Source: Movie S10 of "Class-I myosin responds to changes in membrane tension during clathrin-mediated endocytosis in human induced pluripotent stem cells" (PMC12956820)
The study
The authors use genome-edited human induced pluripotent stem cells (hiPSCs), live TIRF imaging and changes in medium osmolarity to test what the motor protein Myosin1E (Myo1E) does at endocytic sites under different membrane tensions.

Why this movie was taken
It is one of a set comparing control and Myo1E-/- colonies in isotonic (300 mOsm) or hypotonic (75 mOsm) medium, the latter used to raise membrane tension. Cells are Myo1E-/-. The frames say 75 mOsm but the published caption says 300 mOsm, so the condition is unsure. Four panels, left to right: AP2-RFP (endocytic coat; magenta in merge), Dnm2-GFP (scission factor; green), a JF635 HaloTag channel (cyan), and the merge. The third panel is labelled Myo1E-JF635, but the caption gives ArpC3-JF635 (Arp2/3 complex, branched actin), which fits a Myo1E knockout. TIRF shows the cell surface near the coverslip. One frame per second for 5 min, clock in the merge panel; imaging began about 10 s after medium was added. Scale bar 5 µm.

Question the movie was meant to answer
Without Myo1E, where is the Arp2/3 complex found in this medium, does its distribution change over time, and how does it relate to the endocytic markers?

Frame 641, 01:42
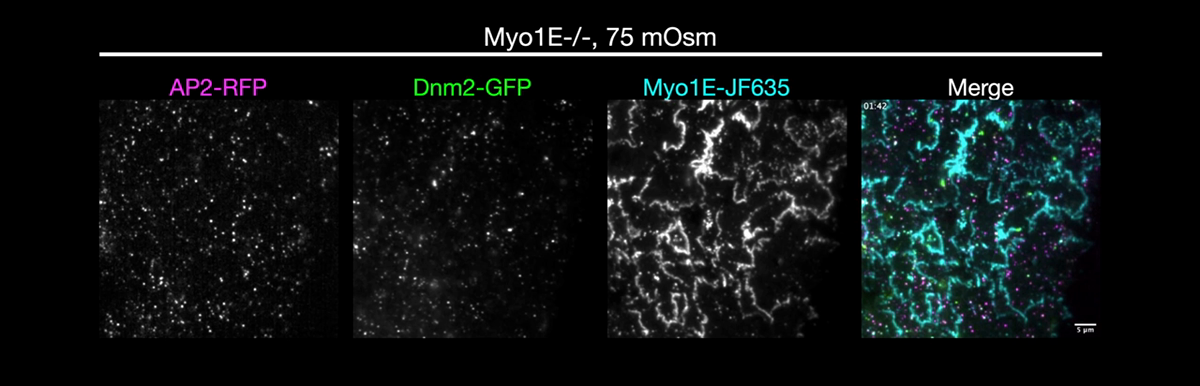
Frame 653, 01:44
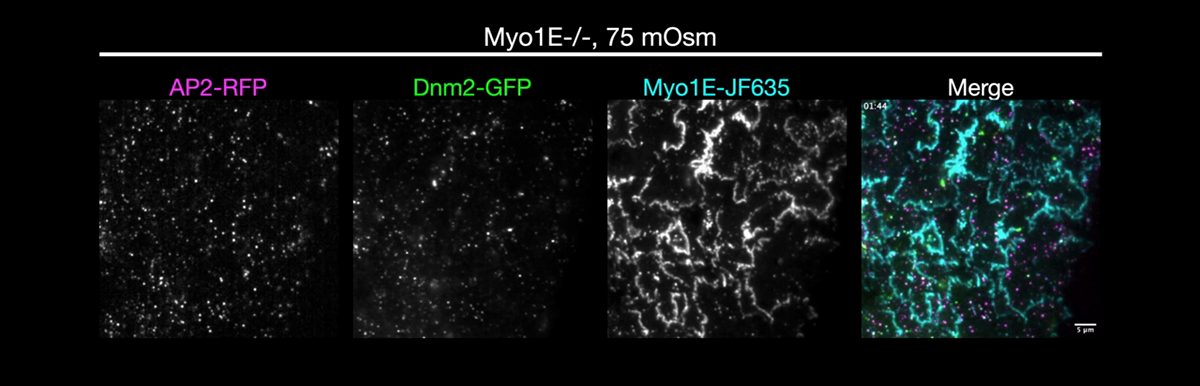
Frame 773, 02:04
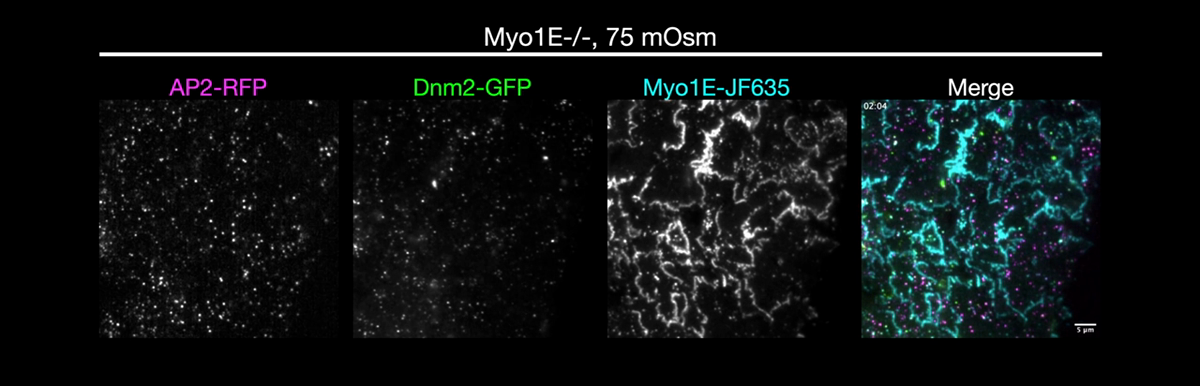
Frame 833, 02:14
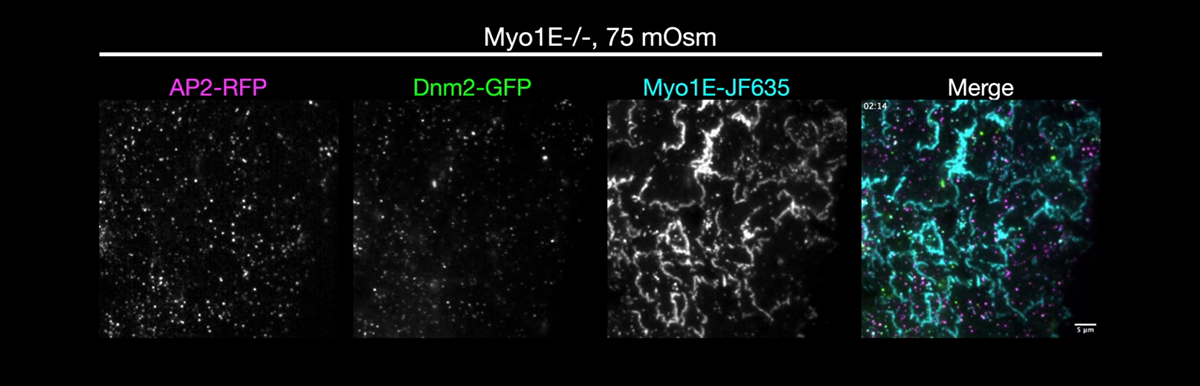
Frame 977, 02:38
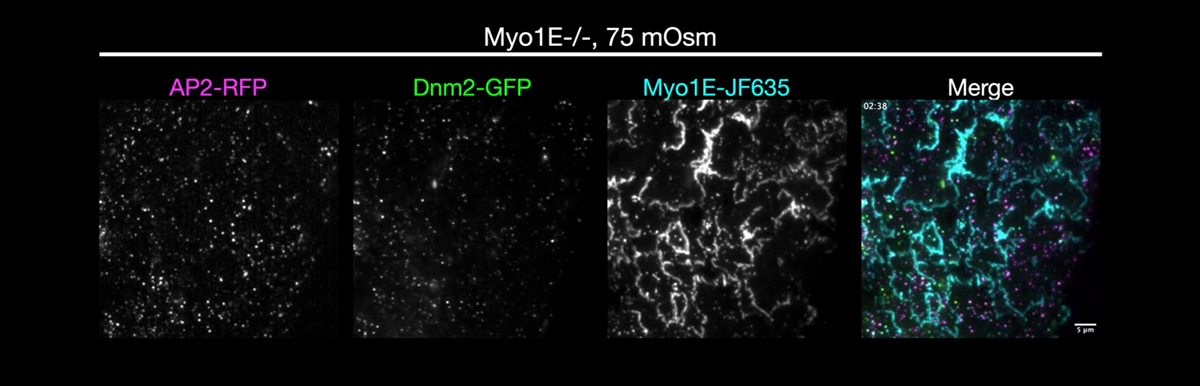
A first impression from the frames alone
Coat turnover nearly stops about 80 s into imaging, with coats held in place rather than lost. Seen: by the notes' counts, about 33 of some 215 bright AP2 sites vanish between 00:20 and 01:20, then about 7, 4 and 4 in the next three minutes, with few new sites. Coats stay bright, so initiation and completion fall together. Established: hypotonic swelling and raised tension slow clathrin coat dynamics. Inference: swelling reaches a threshold after a lag of tens of seconds, and the budding path locks at both entry and exit. The companion hypotonic control slows more gradually (24, 13, 7, 6), so the knockout may stop more sharply, but with one colony each this is only a lead.

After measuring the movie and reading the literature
Coat turnover slows over minutes after swelling
In one colony given dilute medium, the coated patches that swallow bits of the cell surface formed and left less and less often over about two minutes; new patches also became rarer in both hypotonic movies of cells that still have the motor Myosin1E, as expected from the known effects of membrane stretching.

The tests needed to name the cause, membrane tension on the same clock, a dilution control, return to isotonic medium and replicate colonies, cannot be run on these movies. What follows is therefore a measurement of turnover, with cause inferred.

AP2 marks clathrin coats; its loss usually means that a vesicle has left. The first reader saw turnover almost stop about 80 s into a Myo1E-null movie and proposed a threshold locking entry and exit together.

The slowing is real in this colony. In 4 of 4 analysis settings coat losses fell 3.0-3.7x and births 5-8x between 20-80 s and 180-280 s. Bright sites did not decline, and always-present coats stayed bright. The medium is very likely 75 mOsm: labels form a complete set and Fig. 5B shows the same ribbons.

The 80 s stop is not supported. Thirty losses fell in 80-100 s; the best step in losses is at 112-116 s, and step against smooth decay is undecided. Births decline smoothly in 4 of 4 settings. An artificial 80 s slowing was recovered at 76-79 s. A rigid field jolt at 66-72 s blurs timing there. Losses persist at 6-8 %/min, and coats near ArpC3 ribbons leave about twice as often late on, a post-hoc result also hinted at in isotonic movies.

Births fell in 3 of 3 hypotonic movies and losses fell 3x or more in 2 of 3. S11 is the weak case: its losses fell only 1.5-1.8x, its signal faded, and its births fit a step near 109-122 s, so a later switch is not excluded. Losses were near-constant in 3 of 3 isotonic or untreated movies, although births sagged mildly in all three. The Myo1E-positive S7 slows sooner than the knockout and S11 slows less, so one knockout colony lies between two Myo1E-positive ones. No genotype claim can be made.

The best account is progressive swelling and tension slowing initiation and completion over one to two minutes. Dilution of the medium is a live alternative, and fading Dnm2 prevents proof that the losses are scission.

The paper reports the pooled effect, longer lifetimes and more persistent sites at 75 mOsm; I found no within-movie time course. The nearest paper opened shows AP2 traces lengthening gradually during aspiration; another states that tension reduces initiation and slows growth and dissolution. Two further papers could not be opened. What remains is a known effect measured on a finer clock.

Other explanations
1. Sharp tension threshold at about 80 s with entry and exit locking together (about 5%). For: losses in S10 can be fitted by one step. Against: that step is at 112-116 s, S10 births are smooth in 4 of 4 settings, and the synthetic 80 s step was recovered at 76-79 s.
2. A later switch at about 110-120 s (about 15%). For: S10 losses at 112-116 s; S11 births at 109-122 s, step preferred in 4 of 4 settings. Against: S10 births smooth; S7 much earlier (births 35-44 s); the S10 fit sits at the end of the field jolt.
3. Knockout-specific sharper arrest (about 5%, not testable with one knockout hypotonic colony). Against: S7, with Myo1E, slows earlier and its births fall to at most 0.7 %/min, while S11, with Myo1E, slows less, so the two Myo1E-positive colonies bracket the knockout. S7 is a different line (Myo1E-tagged), so it is not a matched control.
4. Bleaching, display, focus or drift (about 3% for the main decline). Against: survives normalisation and four settings, and isotonic losses do not fall. For: isotonic births sag mildly, so part of the birth fall may be technical.
5. Ionic or nutrient dilution, or cell damage, rather than tension (about 15%): the hypotonic solution dilutes DMEM/F12 3:1. Not separable here.
6. Why the first reader saw a near-stop: following only the brightest sites by eye probably undercounted late losses (inference).

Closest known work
PMC13341464 (opened, passages), the nearest: an AP2-eGFP kymograph in a BSC1 cell whose coat traces lengthen gradually on microaspiration, and reduced initiation with longer lifetimes. Same: gradual within-movie slowing of entry and exit. Differs: aspiration, not hypotonic medium; other cells.
PMC9532848 (opened, passages): states that tension is a fast, reversible regulator that reduces initiation density and slows growth and dissolution, and that hypotonic effects recover within about 30 min; cites Ferguson 2016/2017, Willy 2017, Boulant 2011, Kaplan 2022.
PMC12956820 (source, read): longer lifetimes and more persistent sites at 75 mOsm; no time course.
PMC9045820 (opened, passages): fission yeast reduce endocytosis for 2-6 min after acute hypotonic shock; cites a budding yeast block within 2 min.
PMC5702056 (Ferguson 2017) could not be opened; PMC9265150, an id recalled from memory for Kaplan 2022, could not be opened.
Left as new: only the numbers and minute-scale clock of the slowing in these hiPSC movies. No new biology is shown.

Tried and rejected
Image self-correlation at 10, 30 and 60 s and a 58 s cohort of the 250 brightest sites: show slowing but are too smeared to time it. Event detection with constant, exponential, exponential+floor, step and logistic fits and a synthetic slowed control. One sensitivity run failed on a print error and was redone. Logistic fits were unstable across settings and are not used. Dnm2 aligned to losses: no clear burst, so exits were not classified. Completed-track lifetimes (medians 52-76 s) did not separate conditions, so truncation as the cause of the paper's shorter active lifetimes was not supported. Outer against inner: losses 35.3 vs 22.9 %/min at 20-80 s and 6.4 vs 8.9 at 180-280 s, with only 8 late outer events, too few to judge.

